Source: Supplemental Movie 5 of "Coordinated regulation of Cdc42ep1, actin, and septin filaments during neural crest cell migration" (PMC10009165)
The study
The authors use cranial neural crest cells of the frog Xenopus laevis, dissected from embryos and cultured on fibronectin, to test what septin filaments and the Cdc42 effector protein Cdc42ep1 do in cell migration.

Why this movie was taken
It is one of a set comparing control, Septin7 knockdown, Cdc42ep1 knockdown and double knockdown explants. Here embryos received 10 ng of Cdc42ep1 morpholino, which blocks translation of Cdc42ep1. Nuclei are labelled with H2b-EGFP (green) and were detected and tracked with the TrackMate plugin in Fiji; the magenta circles appear to be detected nuclei and the coloured lines their tracks (the line colours are not explained). Single panel, spinning disc confocal, one frame every 5 min for 4 h; clock printed in minutes. Printed scale bar 50 µm.

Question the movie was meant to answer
How fast, how persistently and in what directions do the cells of this explant move over 4 h?

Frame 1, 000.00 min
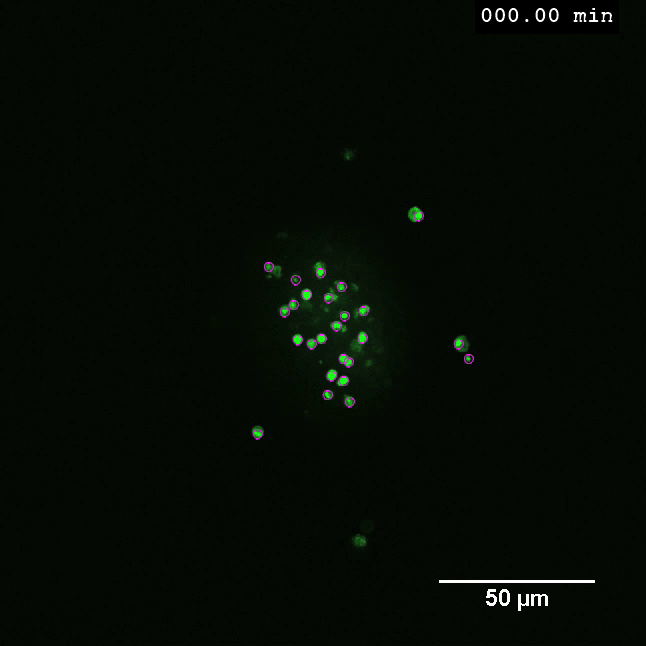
The explant is a piece of Xenopus cranial neural crest still sitting as a compact cluster on fibronectin. About twenty tracked nuclei lie close together in an oval group, and the haze around them suggests that more of the tissue lies out of focus. H2b-EGFP marks chromatin, so each nucleus stands in for its cell's position, while protrusions and cell borders stay unseen.

In other work, these cells grip fibronectin through integrins and crawl with actin-rich protrusions. Contact inhibition suppresses protrusions where neighbours touch, so edge cells polarise toward free substrate and the explant spreads, then scatters. Cdc42 helps set that polarity; its effector Cdc42ep1 binds active Cdc42 and septins and is thought to link them to the actin cytoskeleton. If the presumed knockdown weakens this link, cells might move more slowly or turn more often, which the tracks can test.

No track has accumulated yet, so motility cannot be judged. A few labelled cells already lie apart; some have a bright nucleus inside a rounded, fainter body, and were probably shed during dissection rather than having migrated there. The nuclei measure only about 3 µm by the printed bar, small for this tissue, so absolute speeds need caution.

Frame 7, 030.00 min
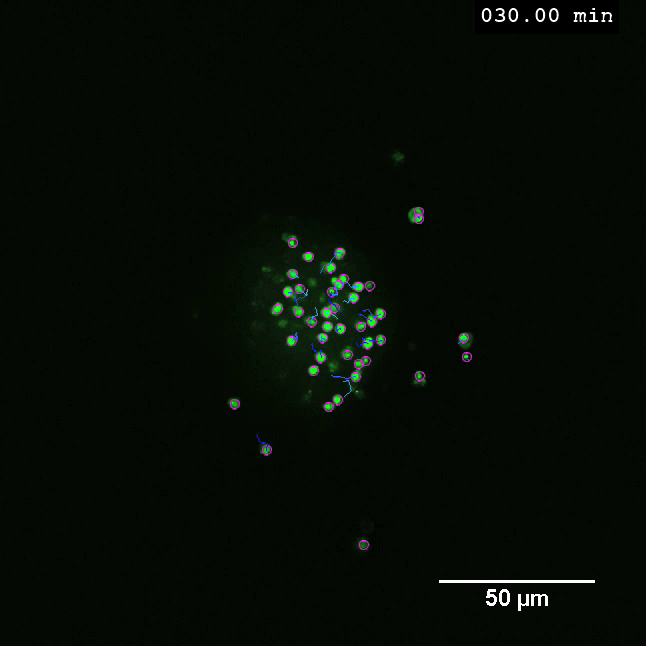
The explant is flattening and starting to spread, but it is still one cluster. About twenty in-focus nuclei have become more than thirty, too steep a rise for division in half an hour. Cells from the overlying tissue are probably settling onto the fibronectin as others make room, though focus drift could add to the count.

Movement is uneven. Some nuclei along one flank have shifted outward by about a nuclear diameter or two, as expected if edge cells polarise toward free substrate. Interior nuclei make short, bent tracks, consistent with cells jostling among neighbours. One sharp turn near the lower margin could be a real reversal or a linking error between close nuclei.

Among the separate cells, two rounded ones have stayed nearly in place, which fits shed, poorly polarised cells, while another has moved about 6 µm by the bar. A nucleus appearing beyond the margin at 20 min jumps about 10 µm per frame, so that cell is probably loosely attached. Without controls, none of this can be assigned to Cdc42ep1 loss.

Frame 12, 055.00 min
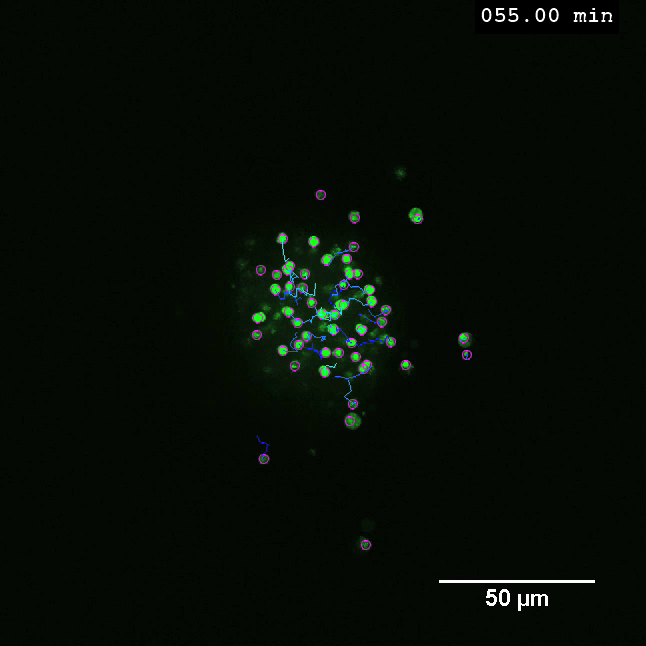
The explant keeps spreading as a cohesive cluster, and movement now differs between rim and interior. Nuclei along the flank that advanced earlier edge outward a further few micrometres, while one at the upper margin moves about 6 µm outward between 45 and 55 min. Interior tracks stay tangled, consistent with neighbours limiting protrusion, although protrusions are unlabelled. Nuclei also come into focus in the formerly hazy opposite flank, probably as more of the thick tissue settles onto fibronectin, so this gain is not pure sideways migration.

Near the lower margin, a diffusely labelled cell appears elongated at 45 min and rounded by 55 min, perhaps through loss of adhesion. Two nuclei beyond the upper margin appear without a connecting track and probably drifted in; one loose cell near the lower flank shifts back and forth, then vanishes. None shows true dispersal.

The earlier "sharp turn" now looks like a fork leading to two nuclei, so a tracking split or overlapping paths is likelier than a reversal.

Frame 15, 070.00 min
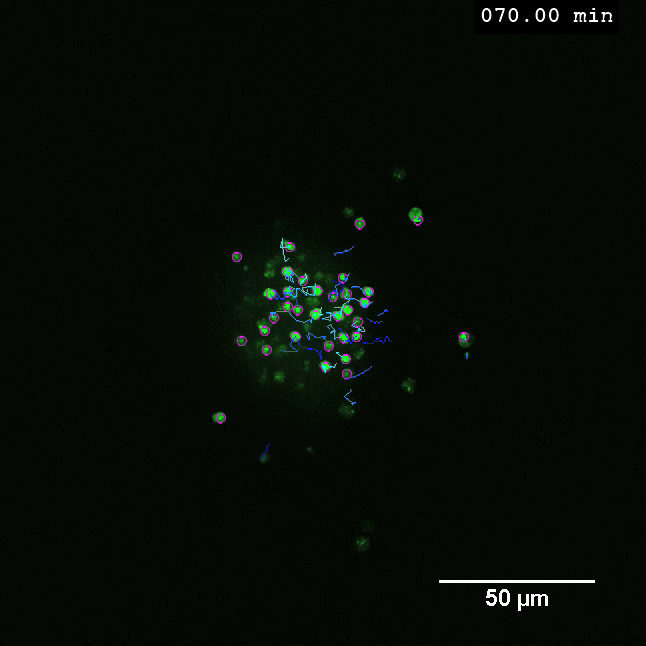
The explant abruptly pulls in from the flank that led its spreading. Between 55 and 60 min roughly half of the in-focus nuclei disappear, tracks are left on bare substrate, and the blurred edge of the tissue on that flank jumps about 5-6 µm inward, while the opposite edge does not retract. Two bright separate cells keep their place and brightness. Some fainter ones dim, so a small focus change may add to the loss, but it would not produce the one-sided shift. Adhesions along this rim probably failed, letting tension in the tissue draw cells inward or lift them off the fibronectin. In other work, neural crest clusters exert their strongest forces at the edge, directed inward (PMC4552721); neither force nor adhesion is labelled here.

The rim does not recover by 70 min. Among nuclei that can be followed after the jump, most shift only about 2 µm with no shared direction, consistent with crowding. The upper-margin nucleus falls back about 3 µm by 60 min, then shifts sideways, so its outward step did not persist. More nuclei reappear on the opposite flank, probably as tissue settles there.

Outside, one newly detected cell travels about 6 µm, then 4 µm, per frame and brightens, probably drifting or settling. Another moves roughly 8 µm by 60 min, back to where it lay before 55 min, then nearly stops, perhaps because it is loosely attached.

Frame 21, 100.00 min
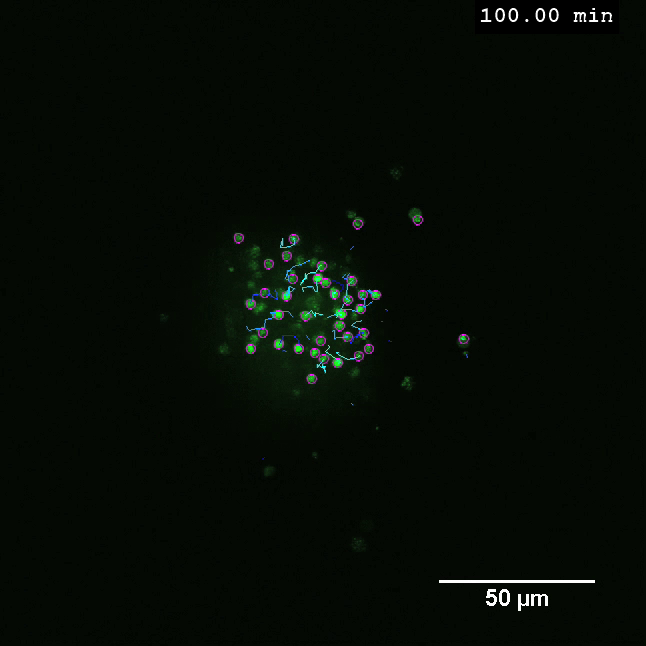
The explant is still one cluster, but cells on both sides now shift outward, so spreading resumes weakly after the pull-back at 60 min. On the previously hazy flank, one nucleus moves steadily outward about 11 µm between 70 and 95 min, and a neighbour deeper in travels about 8 µm the same way, probably because this side now has access to free fibronectin. On the flank that led earlier, nuclei gain only about 2-4 µm, and the tissue edge that drew in has barely recovered.

The gain does not fully hold: by 100 min the deeper nucleus is about 5 µm back inward, a dim nucleus, possibly the outer one, appears similarly displaced, and the blurred tissue edge there also lies about 4 µm farther in. A brief recoil from weak adhesion is therefore likelier than mislinking alone, although slowly dimming separate cells show that focus is drifting too.

Interior nuclei still wander with frequent turns. Old track segments are erased over time, so short lines do not by themselves mean little movement. One loose cell jumps up to 10 µm back and forth before fading, which suggests drifting rather than crawling.

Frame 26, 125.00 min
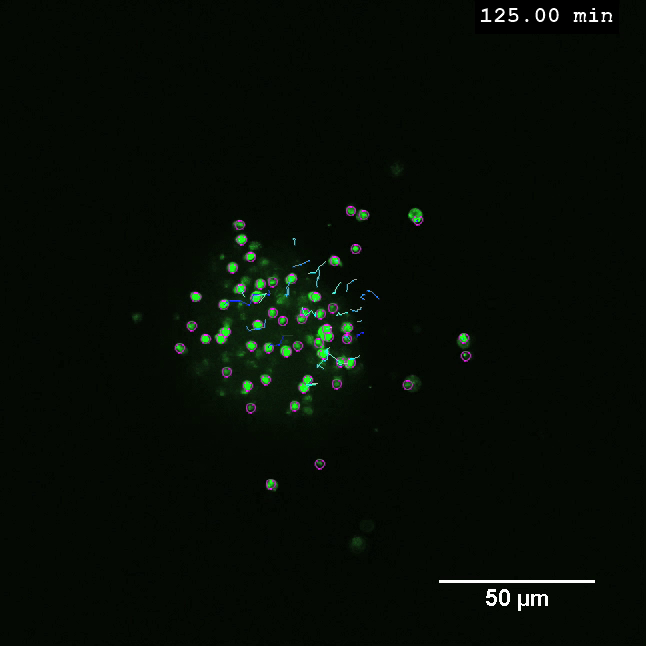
The explant is now spreading mainly toward the flank that lagged at first, while the flank that led early gives way again. A dim outer nucleus on the advancing side moves outward almost straight, about 14 µm in 25 min, mostly at 3-4.5 µm per frame until 115 min, so at least one rim cell moves persistently despite the presumed knockdown. The recoil there at 100 min was therefore brief.

On the opposite flank, nuclei hold until 110 min. By 115 min the rim lies about 5 µm inward, leaving track ends on empty substrate, and it stays inward at 125 min. The blurred bulk of the explant moves with it, roughly 6-8 µm toward the advancing flank and lower margin, so the last large step of the outer nucleus may include passive carriage. Separate cells neither shift nor dim across this step, which rules out stage drift and makes a focus change an unlikely cause. As at 60 min, adhesions on this flank probably failed, so that the rest of the tissue, still attached or under tension, pulled the cluster across.

Two loose cells below and one beyond the advancing flank move about 4-9 µm outward, possibly pushed by unlabelled tissue. The abrupt brightening at 125 min affects separate cells too, so it is optical, not recruitment or division.

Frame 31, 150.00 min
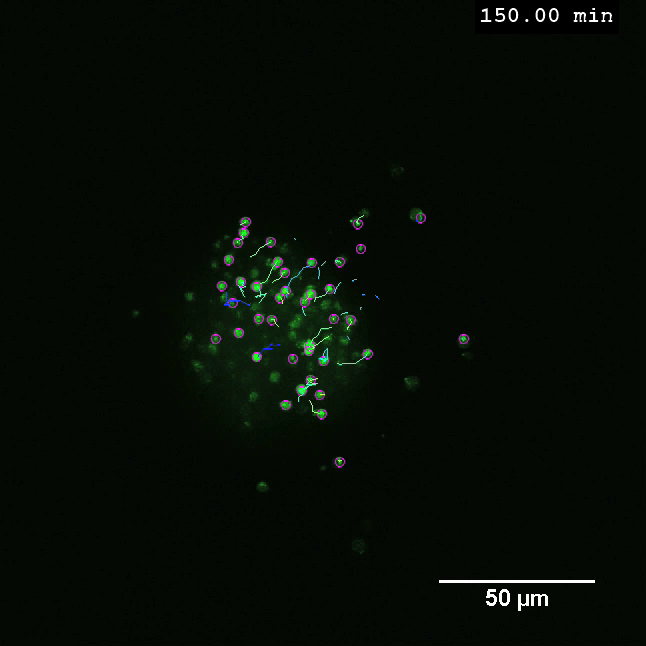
The explant remains cohesive, but its cells now move in local streams rather than spreading evenly. Several nuclei in the upper half travel about 5-9 µm in nearly the same direction, toward the upper margin and the flank that led early. The shared direction suggests neighbours are guiding or pulling one another, or are shifting together as the tissue rearranges. Just inside that flank, at least two nuclei move about 7-9 µm the opposite way, inward. Most distant loose cells barely shift, so this is not stage drift.

The flank that had pulled back no longer retreats: one rim nucleus advances steadily by 5-6 µm while others nearly hold, so any adhesion failure there was local or temporary. On the opposite side, the outermost nucleus returns about 3 µm after 135 min, and many neighbours dim. Its advance has therefore stalled, and my "mainly toward" that flank does not hold beyond 125 min.

Some loose cells dim too, favouring focus change over cell loss. The nucleus appearing below at 135 min is probably a different cell, because a dim one stays near the earlier position.

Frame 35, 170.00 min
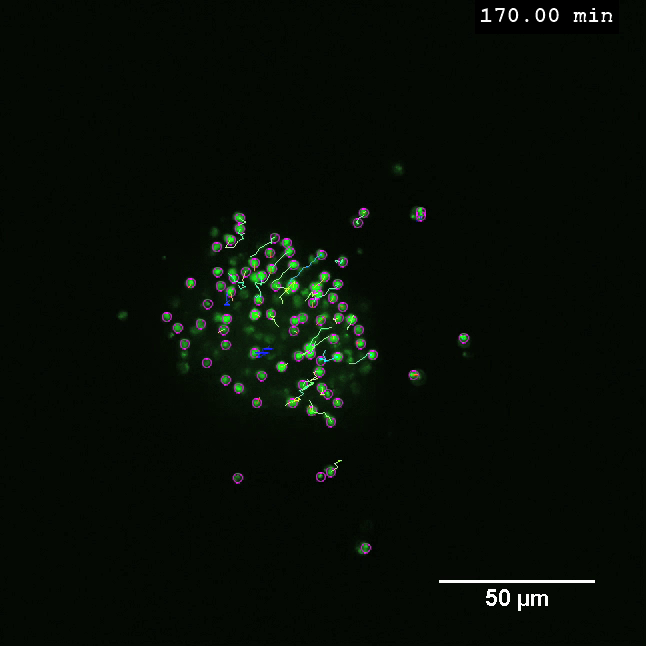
The explant keeps rearranging slowly as one cluster, and the upper stream splits. Several of its nuclei move a further 2-4 µm in their earlier shared direction, so neighbours can stay coordinated for tens of minutes despite the presumed knockdown. Other upper nuclei nearer the late-spreading flank, including two that had been streaming, now move about 2-8 µm toward that flank or the upper margin. Contacts may be pulling cells toward whichever free edge is nearer. Near the lower margin, a rim nucleus also moves out about 4 µm, while the outermost nucleus on the flank that led early gains under 2 µm.

At 165 min, detections roughly double across the tissue as loose cells sharpen too, so focus changed; division or recruitment cannot explain it. The nuclei that reappear show that the earlier dimming did not mean cell loss. On the flank I called stalled, visible nuclei now extend several micrometres farther out, so that conclusion was too firm.

One interior nuclear signal stretches to about 8 µm at 160 min, then looks compact; a nucleus squeezing between neighbours, or overlapping nuclei, could explain this. Below, a loose cell shifts about 8 µm sideways, probably drifting or weakly attached.

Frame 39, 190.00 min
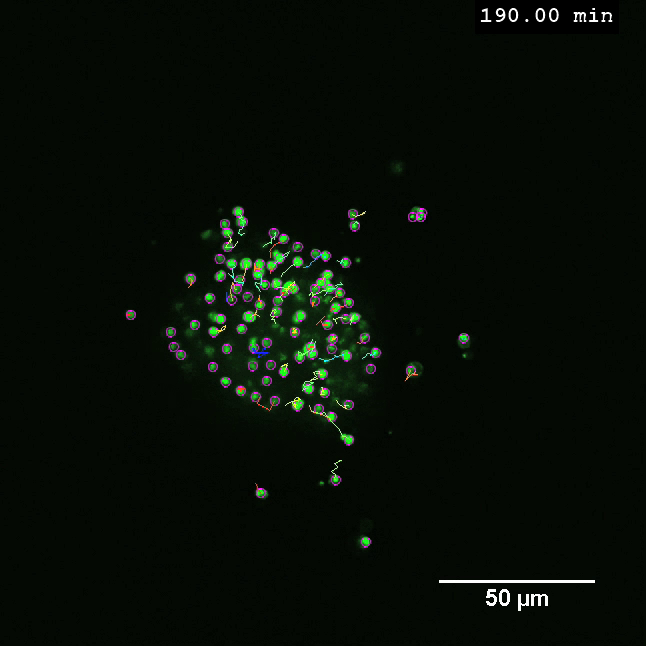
At the lower margin, one cell now leads another away from the cluster, the clearest directed outward movement in this interval. The rim nucleus there advances about 8 µm, fastest in the first ten minutes and slower afterwards, and the nucleus just behind follows about 6 µm along a similar course. The gap between them widens slightly, so the leader may be starting to detach, although unlabelled cell contact could still join them. Leading toward free fibronectin is what contact inhibition predicts; if the knockdown is as presumed, it has not abolished directed movement in this cell.

Elsewhere the explant stays cohesive. The upper stream has largely slowed, with several nuclei gaining only 1-2 µm, while those at the upper corner edge outward about 2 µm. The outermost nucleus on the early-leading flank gains about 1 µm.

A loose cell below jumps about 6 µm by 175 min, then slows, which suggests weak adhesion rather than steady crawling.

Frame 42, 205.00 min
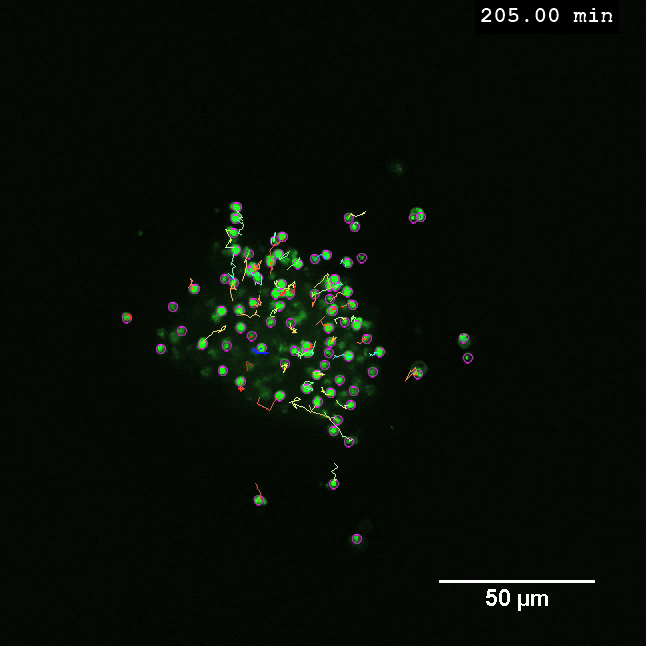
The explant is losing its rounded outline as cells advance at a few sites while the rim between them holds or draws in. At the upper corner, four nuclei now form a single file. The outer two edge outward about 2-3 µm, and another rises about 5 µm to join them, mostly in the first five minutes, so a small stream persists there. Toward the late-spreading flank, an inner nucleus moves outward about 5 µm, mainly after 195 min.

The lower rim between that flank and the lower margin looks straighter by 205 min. Cohesive tissue under tension between well-attached sites could do this, but several nuclei there dim, so focus may contribute.

The lower leader has nearly stopped, gaining under 1 µm, and a previously dim nucleus brightens in the gap behind it. My suggestion that it was starting to detach is therefore unsupported. The roughly 10 µm final step in a track nearby is probably a linking error between nuclei.

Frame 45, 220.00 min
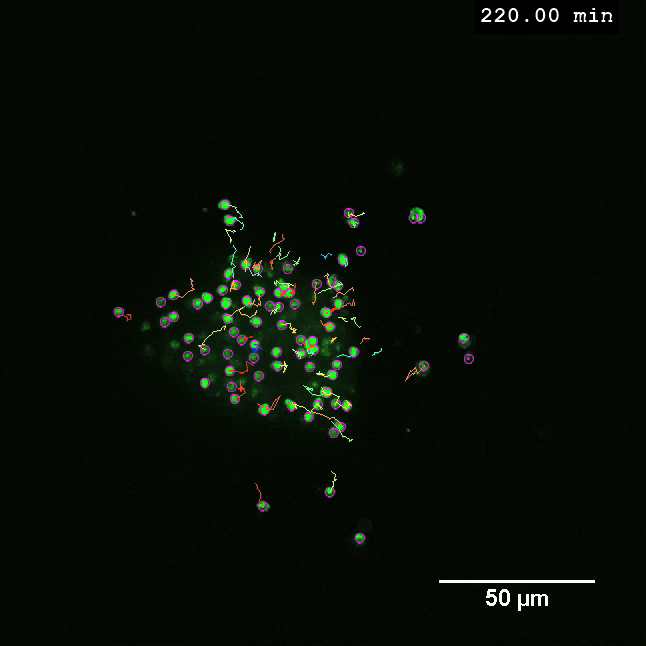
The explant suddenly draws in along its upper and early-leading margins while the opposite side keeps advancing, the same kind of one-frame retraction as at 60 and 115 min, now on a wider front. Rim nuclei hold until 215 min; by 220 min many are gone, leaving track ends on bare substrate, and the blurred tissue edge on the early-leading flank lies about 8 µm farther in. Most separate cells stay visible and in place, so a global focus or stage shift is unlikely. Adhesions probably failed, letting neighbours pull the rim inward or lift it out of focus. This flank has now re-spread and given way more than once, so its grip on fibronectin seems to be the weak point.

The upper single file breaks too. Its inner two nuclei leave their positions, while the outer two keep moving sideways 2-4 µm and now lie about 15 µm from the nearest cluster nucleus. This could be a first detachment, but unlabelled cell bodies may still connect them.

Toward the late-spreading flank, a rim nucleus moves outward about 7 µm, mostly after 210 min, and two lower-rim nuclei shift 6-7 µm, partly outward. The former lower leader dims, then vanishes, leaving the visible tip several micrometres inward, so that advance did not last.

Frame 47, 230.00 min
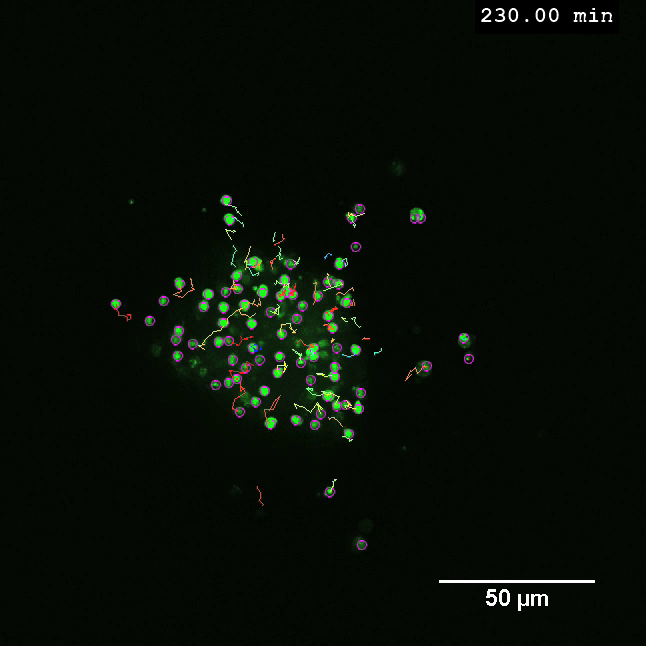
The explant now advances along its lower margin while the upper rim that drew in stays back. At least four lower-rim nuclei shift outward together by about 3-5 µm, and separate cells nearby do not share the movement, so the tissue itself is probably spreading there. Rim cells may be crawling onto free fibronectin, or inner cells pushing as the contracted explant redistributes. One nucleus moves about 3 µm toward the tip lost at 220 min, partly restoring it.

Track ends still lie on bare substrate along the upper margin and parts of the early-leading flank, so the retraction was not a one-frame focus blip. The upper pair neither rejoins nor disperses: its outer nucleus gains about 1.5 µm, its inner one barely moves, and the gap to the cluster stays near 15 µm. An unseen tether remains possible.

Toward the late-spreading flank, the isolated outer nucleus moves about 3 µm farther, mostly sideways. Several others there change brightness or lack continuous tracks, so net advance is uncertain. Below, one loose cell fades from view, probably leaving focus.

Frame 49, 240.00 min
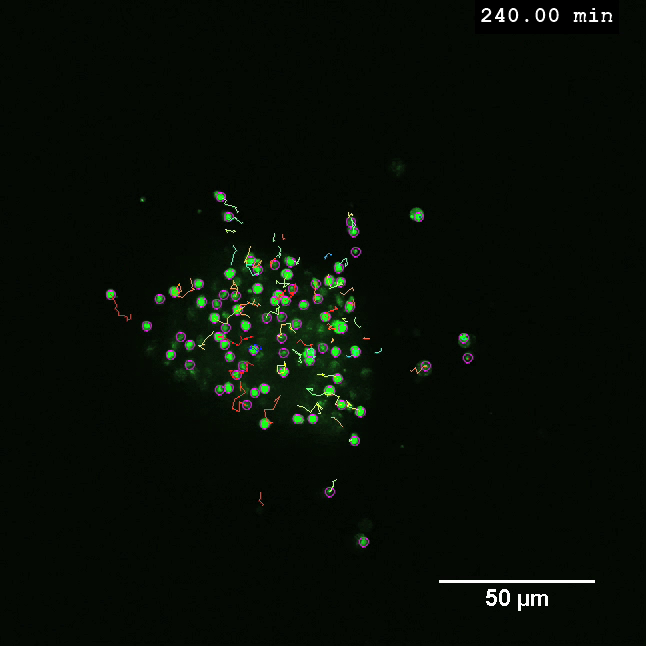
The explant ends the recording by moving collectively toward its late-spreading flank. From rim to interior, several nuclei in the upper half shift about 2-4 µm roughly that way, while most distant loose cells stay put. Neighbours are probably coordinated through contacts as cells pull or push toward free fibronectin. The outermost nucleus there moves another 3-4 µm, faster in the first five minutes and partly along the margin.

The lower advance at 230 min was not sustained as a front: the tip nucleus gains about 3 µm, but others stall or turn inward 2-3 µm. The upper rim stays withdrawn. Of the upper pair, the outer cell moves about 2 µm and the inner 1 µm, so they may be separating slowly without dispersing.

Over 4 h, most cells have moved locally, often with reversals, and the explant has spread unevenly without scattering widely. Matched controls and unbroken tracks are needed before attributing this to Cdc42ep1 loss.

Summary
Neural crest cells grip fibronectin and crawl; in other work, contact inhibition points edge cells toward free substrate. H2b-EGFP shows only nuclei, so protrusions and adhesions here are inferred. The explant starts as a compact cluster (0 min), flattens and spreads first along one flank (to 55 min). At 60 min that flank abruptly pulls in about 5-6 µm. Cells on the other flank then advance (70-125 min), one moving about 14 µm in 25 min, and at 115 min the first flank gives way again and the cluster slides several micrometres toward the advancing side. Upper cells then stream together (125-150 min), the stream splits (to 170 min), and the outline becomes angular, with a single file at one corner (205 min). At 220 min the upper and early-leading rim draws in a third time, leaving two file nuclei apart from the cluster. By 240 min in-focus nuclei span roughly 68 by 59 µm, against about 33 by 44 µm initially, but the cluster has not scattered widely. Rising nuclear counts largely reflect focus and probably cells settling, not proven division.

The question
The movie answers it partly. By the printed bar, nuclei step at a median of about 0.2 µm/min, while coordinated or advancing ones make 0.2-0.6 µm/min over 10-25 min. Persistence is low to mixed: over 30 min, net displacement is typically about half the path length. Directions vary by region, with net spread favouring the late-spreading flank (205 and 240 min frames). Slow focus drift with resets at 125 and 165 min, three sudden retractions, linking errors and erased tracks limit these averages. In the control movie of the set, nuclei step at a similar rate but run straighter, mostly outward (net about three quarters of path). This would fit weaker persistence after Cdc42ep1 loss, but it compares one explant with one, and this movie's treatment rests on the file number. Nuclei look too small for this tissue, so the bar may understate distances.

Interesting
1. The early-leading flank retracts within one frame at 60, 115 and 220 min while most separate cells stay put. Edge adhesions may fail under tissue tension; in other work, traction in these clusters is strongest at the edge and points inward (PMC4552721), and cutting matrix adhesions in protrusions causes recoil (PMC5988567). I am fairly sure of the inward shifts, least at 60 min, where a small focus change may add; I am unsure of the cause. The control loses a rim suddenly too (120 min), so this is not specific to the knockdown. Paxillin and membrane imaging with z-stacks, in control and rescued explants, would test it.

2. The favoured spreading side changes between 55 and 125 min and the cluster becomes lopsided, with no known external gradient. Repeated retraction of one flank probably shifts the cluster toward the other, besides crawling there; uneven settling or local polarity could add. Confidence is moderate. Whole-depth imaging on uniform fibronectin, with a Rac1 activity sensor, would separate them.

3. Upper cells stream together (125-150 min, partly to 170 min), and a file forms (205 min) whose outer pair stays apart through 240 min. Contacts may coordinate movement until they break. I am confident of the shared motion, less of detachment. Labelled N-cadherin and membranes would reveal contacts or tethers; blocking N-cadherin would test their role.

